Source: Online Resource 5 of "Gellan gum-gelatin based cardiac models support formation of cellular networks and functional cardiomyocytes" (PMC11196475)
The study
The authors culture human iPSC-derived cardiomyocytes (line UTA.04602.WT, from a healthy donor) in a gellan gum-gelatin hydrogel, with adipose stromal cells alone or with stromal and endothelial cells, and compare cardiomyocyte structure and function with cardiomyocyte-only controls.

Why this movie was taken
The file order points to the 2D control, that is, cardiomyocytes alone on a thin 0.1% gelatin coating, without hydrogel or other cell types. The file caption does not say so itself. Cells were loaded with the calcium dye Fluo-4 AM (brighter when calcium rises) and filmed at 37 °C with a 20× air objective and a CCD camera. No electrical pacing is described. Calcium recordings in the study lasted 30 s, at about day 14 for the 3D cultures; the exact day, the medium and whether adrenaline was present are not stated for this file. Single panel in false colour; the colour scale is not explained, but blue is probably low signal and green to red high. No clock or scale bar is described.

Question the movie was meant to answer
Does the calcium signal in 2D-cultured cardiomyocytes change over time, and if so where, and how does its timing compare within and between cells?

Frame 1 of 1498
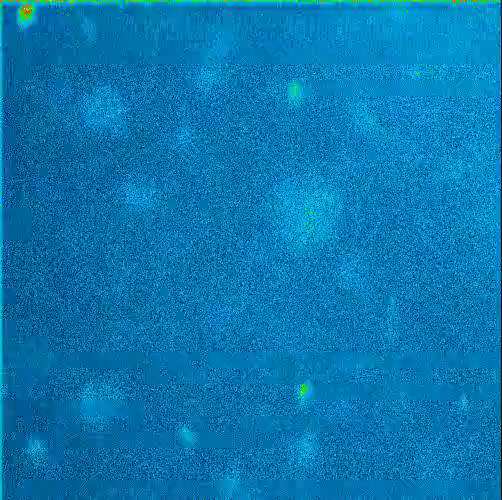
These are probably human iPSC-derived cardiomyocytes grown alone on gelatin, and in this first frame most of them appear to be at rest, between beats. From other work, such cells usually beat without pacing. Spontaneous depolarisation opens L-type calcium channels, the entering calcium triggers ryanodine receptors to release more from the sarcoplasmic reticulum, and calcium binding to troponin C starts contraction. SERCA and the sodium-calcium exchanger then clear the cytosol. Where gap junctions couple neighbours, the action potential passes between them and their transients nearly coincide; uncoupled cells keep their own rhythms. Fluo-4 reports the cytosolic calcium, so the recording can test whether cells fire, how regularly, and whether together.

Here Fluo-4 is low and nearly uniform, with only faint, diffuse patches, the broadest near the centre of the field. These may be the thicker perinuclear parts of cells or cell clusters holding resting dye; cell borders cannot be resolved, so individual cells cannot yet be assigned. A few compact spots are much brighter. They could be rounded, calcium-overloaded or dying cells, or trapped dye, and only their behaviour over time can separate these from active myocytes. One frame cannot distinguish diastole from quiescence.

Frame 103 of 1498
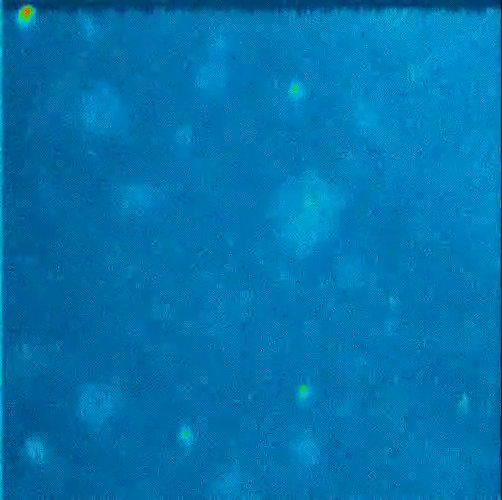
The cardiomyocytes fire one calcium transient together, contract and return to rest, so for the responding cells the first frame was probably diastole rather than quiescence. Fluo-4 is at rest at frame 40 and strongly raised by 43 in two of the compact spots, in an elongated cell on the right side of the field, and across most of the dim layer on both sides. It is already falling at frame 51, is near resting level in the compact spots by about frame 58 to 65, a little later in the dim layer, and stays low to frame 103. If the file covers 30 s, the rise takes about 0.1 s and the fall a few tenths of a second, speeds that suit fast store release and then clearance by SERCA and sodium-calcium exchange.

The two flashing spots are therefore not simply dead cells or trapped dye; they may be thick or rounded myocytes. The corner spot and the broad central patch brighten little, so they probably hold static dye or non-firing cells. Yet the corner spot and other steady spots shift sideways just after the calcium rise and then return, so the layer shortens and tugs on them. Distant sites rise within one sampled step (0.06 s), which fits electrical coupling, but the direction of spread is too fast to see.

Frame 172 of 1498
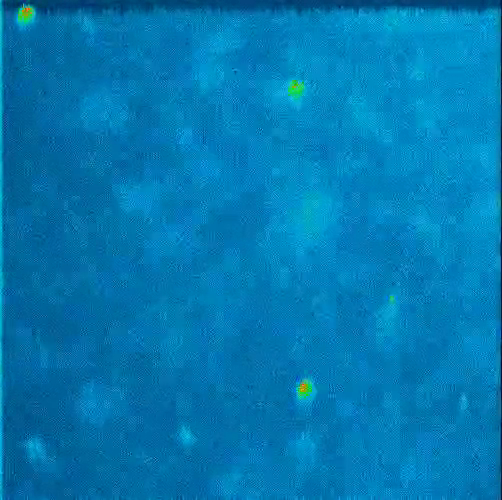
The cardiomyocytes beat rhythmically: they fire a second transient, rest, then begin a third. Fluo-4 rises again at about frame 105, is high at 115, close to resting by 126, flat through 161, and rising once more at 172. Assuming the file covers 30 s, these beats start 1.26 and 1.33 s apart, a plausible spontaneous rate for iPSC-derived cardiomyocytes. The quiet phase is probably diastole, with SERCA refilling the stores and slow depolarisation leading to the next action potential.

The same two compact sites and the elongated cell respond each time, along with a faint, wide rise in the surrounding layer. Recurring together across unstained-looking gaps strengthens the case for gap-junction coupling through dim intervening cells over chance coincidence, but any conduction delay is too short to see. The corner spot does not brighten with the beat, as expected of non-firing cells or trapped dye, though it is pulled slightly each time its neighbours contract.

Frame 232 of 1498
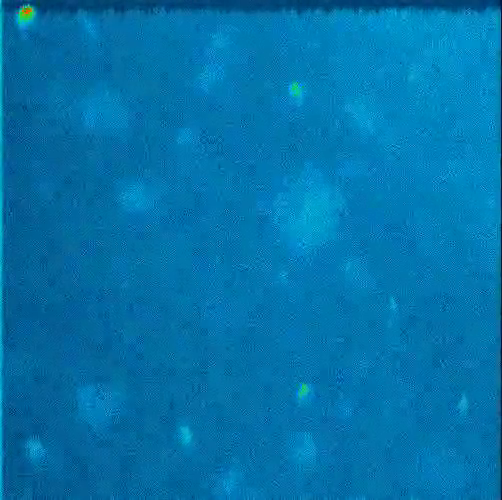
The cardiomyocytes finish their third transient and return to diastole, with no fourth beat by frame 232. Fluo-4 stays high in both compact sites and the elongated cell through frame 182, then is near resting level at 192 and flat afterwards. Assuming 30 s in total, calcium stays raised for at least about 0.2 s before a faster fall. That probably reflects continued L-type entry and store release during the action potential plateau, then clearance by SERCA and sodium-calcium exchange. The cells then rest for at least 0.8 s, so this onset-to-onset interval exceeds 1.2 s, which still overlaps the previous estimate and shows no clear irregularity.

The sites recover within the same sampling interval, consistent with coupling. The core of the central patch is also slightly higher during the transient, so my earlier reading of it as static needs softening: it may include weakly firing cells, or gather light from active neighbours, above a large constant background.

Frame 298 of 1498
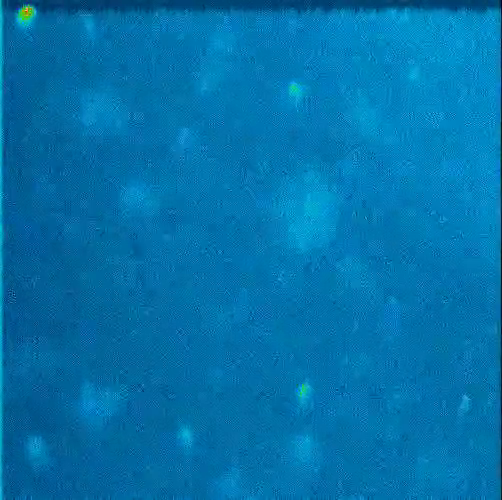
The cardiomyocytes fire a fourth transient and then spend the rest of the interval in diastole. Fluo-4 rises at about frame 236, is high in both compact sites and the elongated cell at 243, close to resting by 254, and flat through 298. On the 30 s assumption, the main transient in these sites fits within about 0.45 s, and its onset follows the third by 1.3 s. With earlier intervals of 1.26 and 1.33 s, this is close to one steady rhythm of about 46 beats per minute.

The rise also reaches faint patches between the upper compact site and the right edge, which fade with it. These are probably the dim intervening myocytes I inferred, which makes gap-junction coupling more plausible, although the direction of spread is still hidden. The central patch rises less than the ring of layer around it, so it probably holds steady dye above or below firing cells. Several diffuse patches on the left also change little themselves, but the dim layer between them rises with the beat, so firing cells cover most of the field.

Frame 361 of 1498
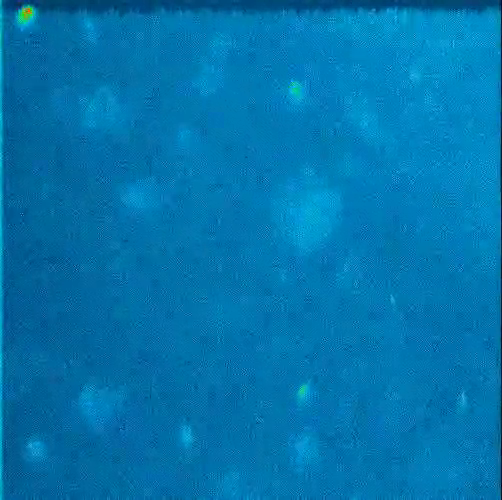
The cardiomyocytes fire a fifth transient and return to diastole, keeping close to their earlier rhythm. Fluo-4 is low at frame 298, rises at about 300, is still high at 309 in both compact sites and the elongated cell, near resting level by 319, and flat through 361. If the file lasts 30 s, onset follows the fourth beat by 1.27 s. The five onsets so far average 1.29 s apart, about 46 beats per minute, and vary by less than 0.1 s. One steady pacemaker, probably a spontaneously depolarising myocyte or group, could explain this.

A small focus in the diffuse patch beside the upper compact site brightens with the beat and fades with it, marking another responding cell. This adds to the case for coupling without showing which cell leads. The central patch shows no clear core rise, as expected if most of its signal is steady dye.

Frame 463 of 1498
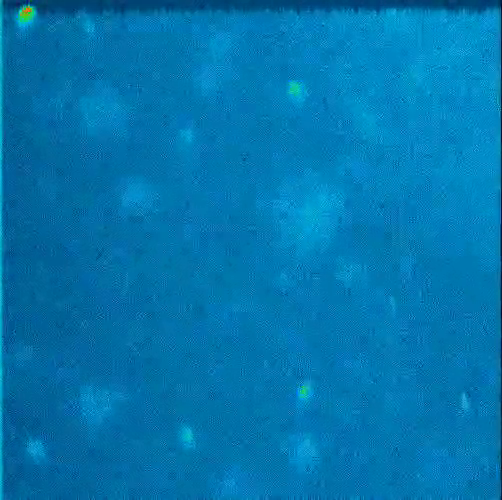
The cardiomyocytes fire two transients in this interval, each followed by full recovery. The first begins at about frame 362, straight after the previous diastole, and is high at 364 to 370 across both compact sites, the elongated cell and the dim layer. Fluo-4 is back at rest by 403, rises again at about 426, is high at 430 to 433, mostly down by 441 and near resting level by 448 in the brightest sites. If the file lasts 30 s, the rise takes about 0.1 s and much of the fall about 0.2 s, so fast store release followed by SERCA and sodium-calcium exchange clearance remains the likely cause.

The onsets follow one another by 1.26 and 1.27 s, so no beat is skipped and the pacemaker holds its earlier rhythm. A diffuse patch near the right edge brightens with these beats, adding a responder to the apparently coupled layer. A small cell below it brightens clearly with the second beat and, with both, is drawn to one side and back, as contraction of its surroundings would do. The central patch changes little compared with the cells around it.

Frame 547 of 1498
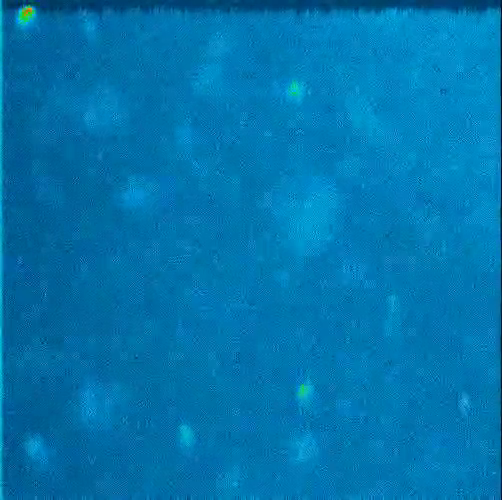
The cardiomyocytes complete another beat and stand at the foot of the next by frame 547. This time the rise is caught in stages. Fluo-4 is about a fifth of the way up in the compact sites and elongated cell at frame 487, near its peak at 490, has fallen sharply by 502 and is near rest by about 517. At 487 most dim patches are raised by a similar share of their own transient, so the wider layer is not activated visibly later; its early rise is simply too faint to notice. Some patches toward the right edge do reach their peak slightly later and fade more slowly.

On the 30 s assumption this beat follows the last by 1.25 s, about 48 beats per minute, so the rhythm is unchanged.

The small spot left of the lower compact site brightens slightly and is still raised at 502 as its neighbours fall. It also shifts toward the compact site and back, so contraction probably moves it; a separate, weak calcium response there remains possible.

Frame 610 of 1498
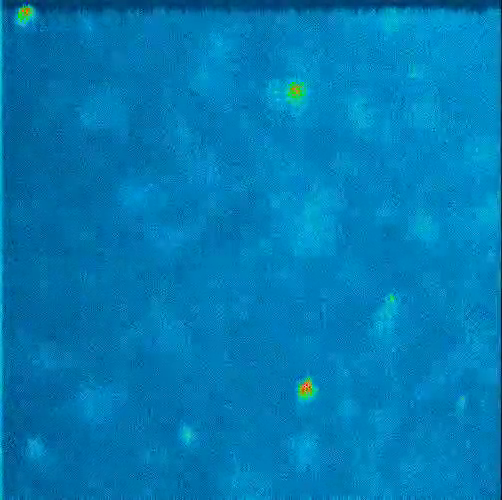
The cardiomyocytes fire a beat just after frame 547, spend a full diastole at rest, and fire again by frame 610. Fluo-4 rises at about frame 548, is high at 550 and still raised at 557 in both compact sites and the elongated cell, near rest by 568 and flat through 599, then rises at about 607. If the file lasts 30 s, these beats start 1.20 and 1.18 s after the ones before, slightly closer together than the first intervals of about 1.3 s.

At 610 the wider layer and patches toward the right edge rise more clearly than at 557, because 610 falls near the peak and 557 during the decline; the transients themselves are similar in height. In the elongated cell, Fluo-4 is brightest at one end, perhaps where the cell is thicker or richer in release sites; no wave along it is resolved. The corner spot still does not brighten with the beat, though it is pulled aside each time the surrounding cells contract.

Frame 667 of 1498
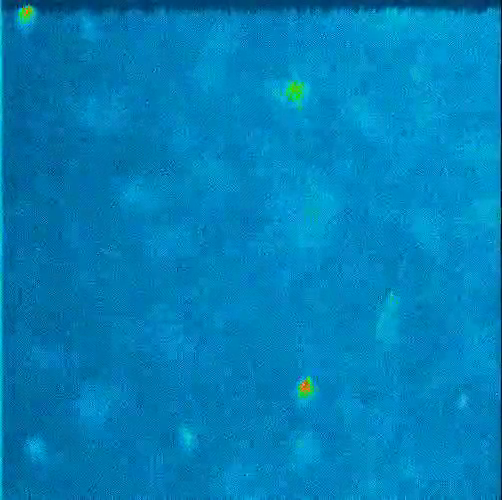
The cardiomyocytes clear calcium from one beat, rest through diastole and start another on nearly the same rhythm. Fluo-4 has partly fallen by frame 619, is close to rest at 629, stays flat through 657 and rises again at about 665. If the file lasts 30 s, the two onsets are 1.17 s apart, so the slight shortening of the cycle continues.

Frame 667 catches the end of the release phase, because calcium was at rest 0.2 s earlier. Relative to their own transients, the two compact sites are equally far up at 667 and the elongated cell is already at its peak, so the lower site's greater brightness does not mean that it leads. In the decay at 619 both compact sites and the elongated cell's body have also lost similar shares of their signal. The dim patches toward the right edge keep more of theirs, which probably reflects slower clearance there, although the coarse colour scale makes this uncertain. The small spot left of the lower compact site does not brighten clearly at 667, and the central patch rises less than its surroundings.

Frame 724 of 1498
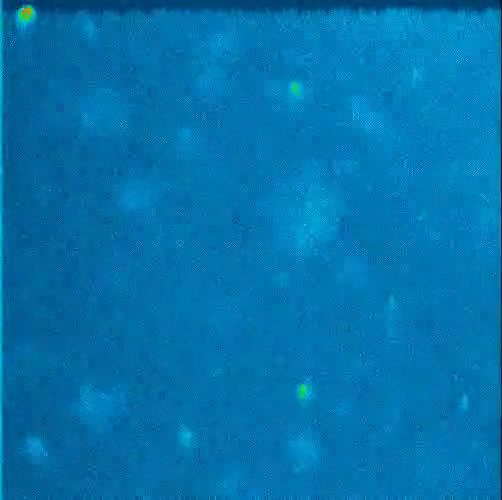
The cardiomyocytes finish this beat and return to full diastole, which lasts to frame 724. Fluo-4 is already falling at frame 677, is near resting level by 686 and stays flat afterwards. If the file lasts 30 s, most of the clearance takes under 0.4 s, again fitting SERCA and sodium-calcium exchange.

At 677 the lower compact site looks much brighter than the elongated cell, but it has lost about half of its own transient, no less than that cell's body. Its brightness therefore reflects a larger signal, from more dye or a thicker cell, rather than slower clearance or leading the beat. The patches toward the right edge hold on to more of their smaller transients, so recovery probably does differ across the layer. The small spot left of the lower site shows no clear late rise at 677, so there is little to suggest delayed activation there.

At 724 Fluo-4 is still at its resting level in the wider layer and close to it in the compact sites. With 1.17 s already passed since the last onset, the next beat should be near.

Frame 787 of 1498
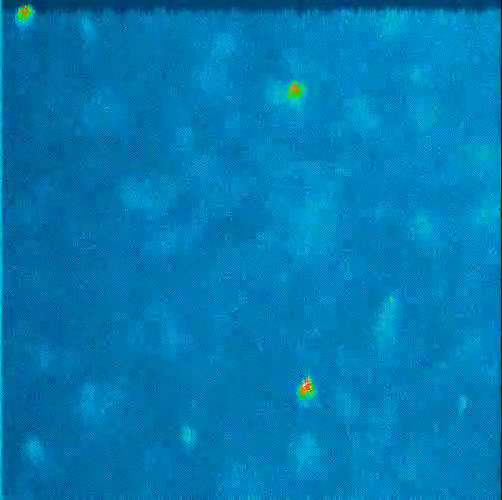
The cardiomyocytes complete one beat, rest through diastole and fire again by frame 787. Fluo-4 rises at about frame 726, is on its way down at 735, near rest by 745 and flat through 777, then rises at about 783. If the file lasts 30 s, most of that transient is over within about 0.4 s, and the last two intervals are 1.21 and 1.14 s, in keeping with a fairly steady pacemaker.

At 787 the transient is near its peak: the elongated cell is raised along its length, and the dim layer rises toward the right edge and, more weakly, left of centre. The responding layer therefore covers most of the field, although no direction of spread is resolved. With each beat the cells also contract. Spots that do not themselves flash, such as the corner spot, the small spot left of the lower compact site and a small cell toward the right edge, shift together with the calcium transient and slide back as it fades. The movement peaks roughly 0.1 to 0.2 s after the calcium upstroke, the order expected if calcium binding to troponin C drives shortening.

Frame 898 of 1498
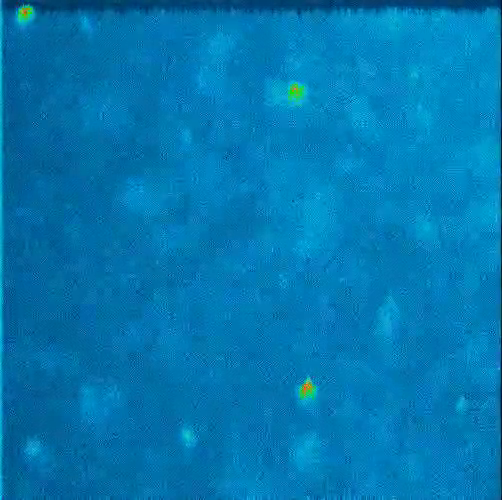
The cardiomyocytes finish one beat, rest, and fire again, now at a slightly faster rhythm. Fluo-4 rises at about frame 837, is high in both compact sites and the elongated cell at 838 and 845, falls steeply by 853, is near rest from about 861 to 883, and rises again at about 890. If the file lasts 30 s, the last two intervals are both 1.08 s, about 56 beats per minute, shorter than the earlier average of about 1.2 to 1.3 s. Diastolic depolarisation may have become a little steeper in the pacemaking cells, but ordinary beat-to-beat variation or an effect of imaging light is also possible.

By 898 the elongated cell's brighter end has lost most of its signal, while the body of that cell and both compact sites are still near three-quarters of their peaks. Calcium is probably cleared sooner at that end, perhaps because SERCA or exchanger is richer there, though contraction could also carry the end out of focus. The small spot left of the lower compact site barely brightens this time, weakening its case as a responder.

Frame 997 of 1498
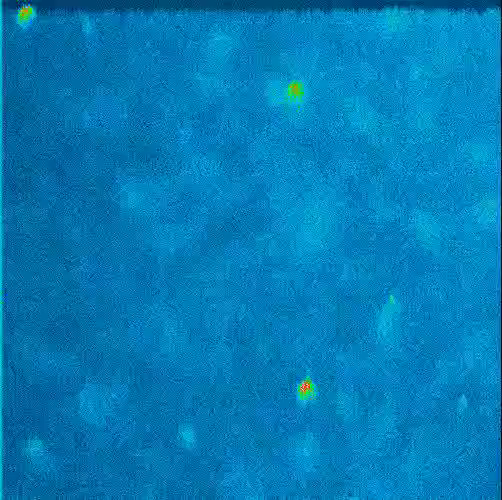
The cardiomyocytes complete one beat, rest through diastole and fire again, and the faster rhythm persists. Fluo-4 is low at frame 937, rises at about 943, is high at 945, partly down at 952, close to rest in the brightest sites by about 960 and low until 989, then rises at about 996. If the file lasts 30 s, the last two intervals are 1.04 and 1.06 s, about 57 beats per minute. A sustained shift in pacemaking is now likelier than one early beat, though its cause remains unknown.

Dim patches toward the right edge rise with the brighter cells at 945 and 997, as coupling would predict, but no site visibly leads. At 952 both compact sites and the elongated cell are partly down, whereas some of those patches are still near their own peaks. The compact sites stand out longer to the eye only because their transients are far larger. Clearance therefore probably differs across the layer, being slower in the dim patches. The elongated cell's bright end is no slower than its body here.

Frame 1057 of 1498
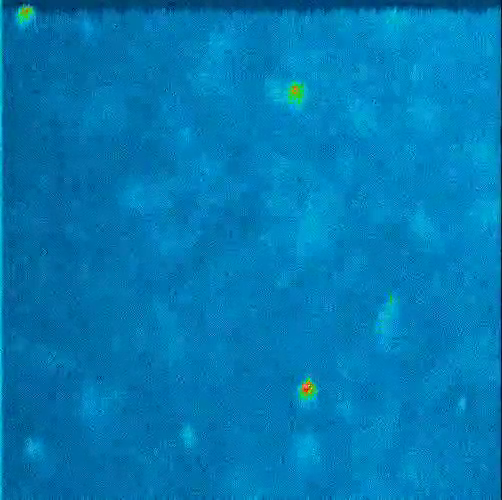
The cardiomyocytes clear one transient, rest through diastole and fire the next, again together at this sampling. Fluo-4 is high at frame 997, falling by 1007, close to rest by 1017 and low until 1047, then rises at about 1051 and is high at 1057. If the file lasts 30 s, these onsets are 1.12 s apart. That is slightly longer than the previous 1.04 to 1.08 s but still well below the early 1.3 s, so the faster pacing continues with a small variation from beat to beat.

At 1007 the compact sites and both parts of the elongated cell have fallen to about half of their transients, while the dim patches toward the right edge keep more. Recovery therefore again looks slowest in those patches, and the bright sites merely remain easier to see. At 1057 the elongated cell is raised along its length, as it was at 997, and no wave along it is resolved.

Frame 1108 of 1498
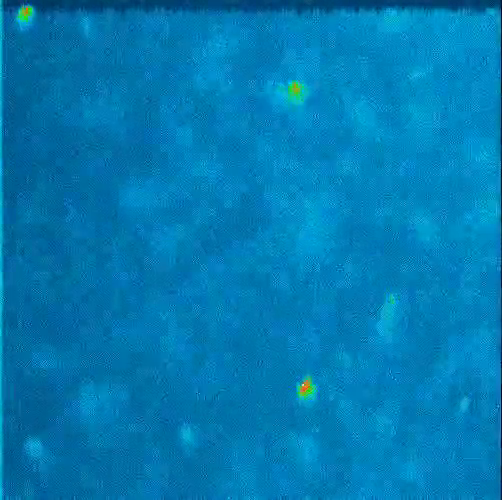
The cardiomyocytes clear the transient, rest through diastole and fire again together, and the faster rhythm looks sustained. Fluo-4 is well down by frame 1065, near resting level by 1074, flat to 1099, and rises at about 1107. If the file lasts 30 s, the last three intervals are 1.06, 1.12 and 1.11 s. The first seven intervals ran from 1.25 to 1.33 s and those that followed fell from 1.20 to 1.04 s, so the rate rose gradually and has since eased slightly. Steeper diastolic depolarisation in the pacemaking myocytes could do this, through faster calcium cycling or funny current; warming or light stress are alternatives. The transients keep the same height throughout, so the faster rate comes without a visible change in calcium release.

At 1065 the lower compact site still outshines the elongated cell, but both have lost about three-quarters or more of their transients, so its brightness does not show slower clearance. At 1108 the elongated cell and the dim layer toward the right edge rise too, as coupling predicts, with no visible leader.

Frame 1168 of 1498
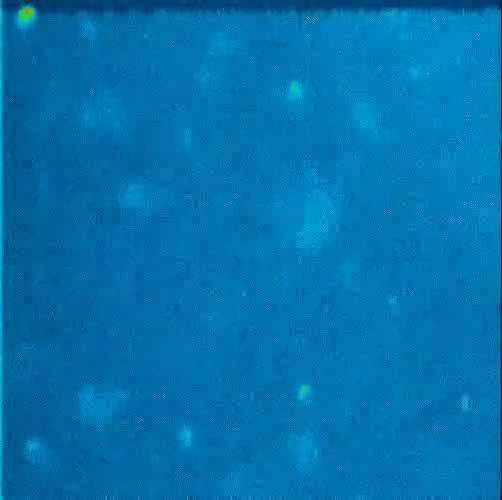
The cardiomyocytes clear this transient and then stay in diastole longer than after the recent beats. Fluo-4 is falling by frame 1118, near resting level at 1128 and flat through 1168, with no new beat. If the file lasts 30 s, this onset-to-onset interval exceeds 1.2 s, against 1.04 to 1.12 s for the recent beats. The gradual speeding has therefore stopped, at least for this cycle. Slower diastolic depolarisation in the pacemaking myocytes, a later calcium release that helps trigger it, or a change of leading cell could delay the next beat. No site fires alone during the pause, as expected if one rhythm drives the coupled layer.

At 1118 the lower compact site is still bright but is at about half of its transient, close to the elongated cell's body, while that cell's bright end has nearly recovered. A dim patch above the cell keeps more of its own transient, and so do others toward the right edge, so slow recovery belongs to those patches rather than to the brightest site. The central patch stays visible throughout diastole, consistent with mostly constant dye.

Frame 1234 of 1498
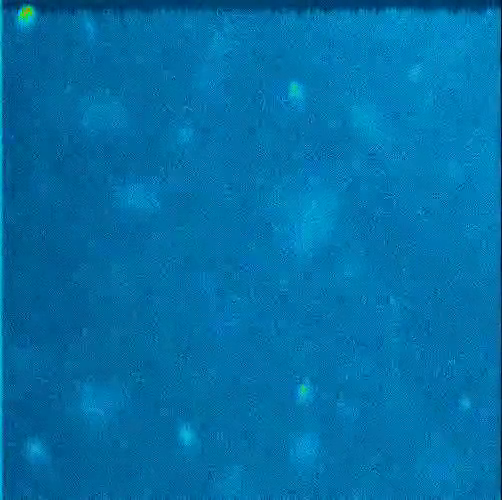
The cardiomyocytes end their long pause with one joint transient, then settle into another full diastole. Fluo-4 rises at about frame 1173, is high at 1179 in both compact sites, the elongated cell and the dim layer toward the right edge, near resting level in the brightest sites by 1190 and flat through 1234. If the file lasts 30 s, this onset followed the previous one by 1.32 s, and the next beat is still absent 1.2 s later. The pacing has therefore slowed back to about the early rhythm in a single step and for more than a single beat. Slower diastolic depolarisation in the pacemaking myocytes, or a switch to another leading group, remains a possible cause. The cells still rise together after the longer rest, as coupling predicts.

Recovery remains quick, and the transient is no larger after the longer rest, so the extra time adds no visible calcium release. At 1190 the compact sites are still slightly raised, but only by about a tenth of their transient, while patches toward the right edge keep up to two-fifths of theirs. The small spot left of the lower compact site does not brighten, so it probably holds mostly static dye and is simply moved by the contraction.

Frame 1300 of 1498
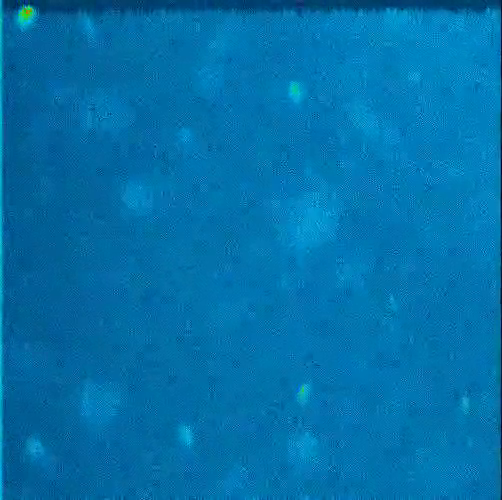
The cardiomyocytes fire one more transient together and return to diastole, keeping the slower rhythm. Fluo-4 is low at frame 1234, rises at about 1240, is high at 1245 in both compact sites, the elongated cell and the dim patches toward the right edge, mostly recovered by 1256 and flat through 1300. If the file lasts 30 s, the last two intervals are 1.32 and 1.34 s, about 45 beats per minute, against 1.04 to 1.12 s before the long pause. The slowing therefore spans at least two intervals, which suits a lasting change in the pacemaking myocytes better than one delayed beat, though the cause remains unknown.

At 1256 the lower compact site and the elongated cell's body have fallen to a similar fraction of their transients, so the site's remaining glow reflects its larger signal. That cell's bright end has fully recovered from its transient but stays faintly visible well into diastole, so it probably holds more dye or thicker cytoplasm. No site visibly fires alone between beats, as coupling predicts.

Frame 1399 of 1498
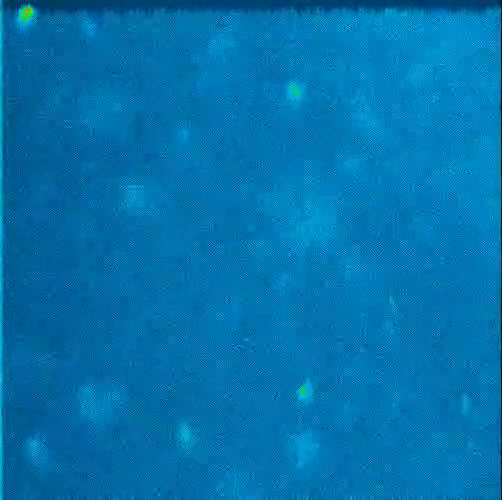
The cardiomyocytes fire two joint transients in this interval, with a full diastole between them. The first begins at about frame 1308, is high at 1309 to 1312 across the compact sites, the elongated cell and the dim layer, and has cleared by 1339. Fluo-4 then stays low to 1369, rises at about 1376, and nearly recovers by 1399. If the file lasts 30 s, these onsets follow the ones before by 1.37 and 1.38 s, about 44 beats per minute, so no beat is skipped. The slowing that began with the long pause persists and deepens slightly, suggesting a lasting change in the pacemaking myocytes' diastolic depolarisation or in which group leads.

In the second beat Fluo-4 rises within about 0.1 s, remains high at 1384 in the compact sites and falls sharply by 1391, as expected of fast store release followed by clearance. At 1384 the upper compact site is slightly brighter than at 1377, while the elongated cell has begun to dim, most of all at its bright end. The upper site may peak a little later, but this does not establish activation order. The central patch again shows little rise.

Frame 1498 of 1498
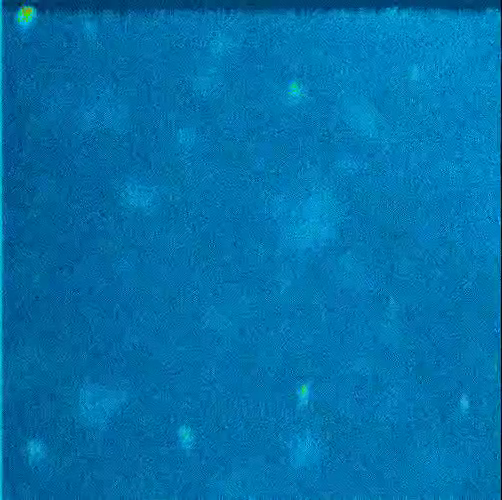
The cardiomyocytes fire one last joint transient and end the recording in diastole, still on the slower rhythm. Fluo-4 is low at frames 1438 and 1444, rises at about 1446, is high at 1453 in both compact sites, with a fainter rise in the elongated cell and the dim layer toward the right edge. It has mostly fallen by 1461 and stays near rest through 1498. If the file lasts 30 s, this onset follows the previous one by 1.38 s, about 43 beats per minute, so the slowing lasts to the end, though its cause remains unknown.

Rise and most of the fall fit within about 0.32 s, so release and clearance remain fast. At 1461 the lower compact site is still slightly raised, but by about the same share of its transient as the elongated cell's body, while dim patches toward the right edge keep more. The central patch again shows no clear core rise. Across the recording, nearly the whole layer rises and contracts together with variable pacing, which best fits a coupled layer, but no leader or direction of spread is resolved.

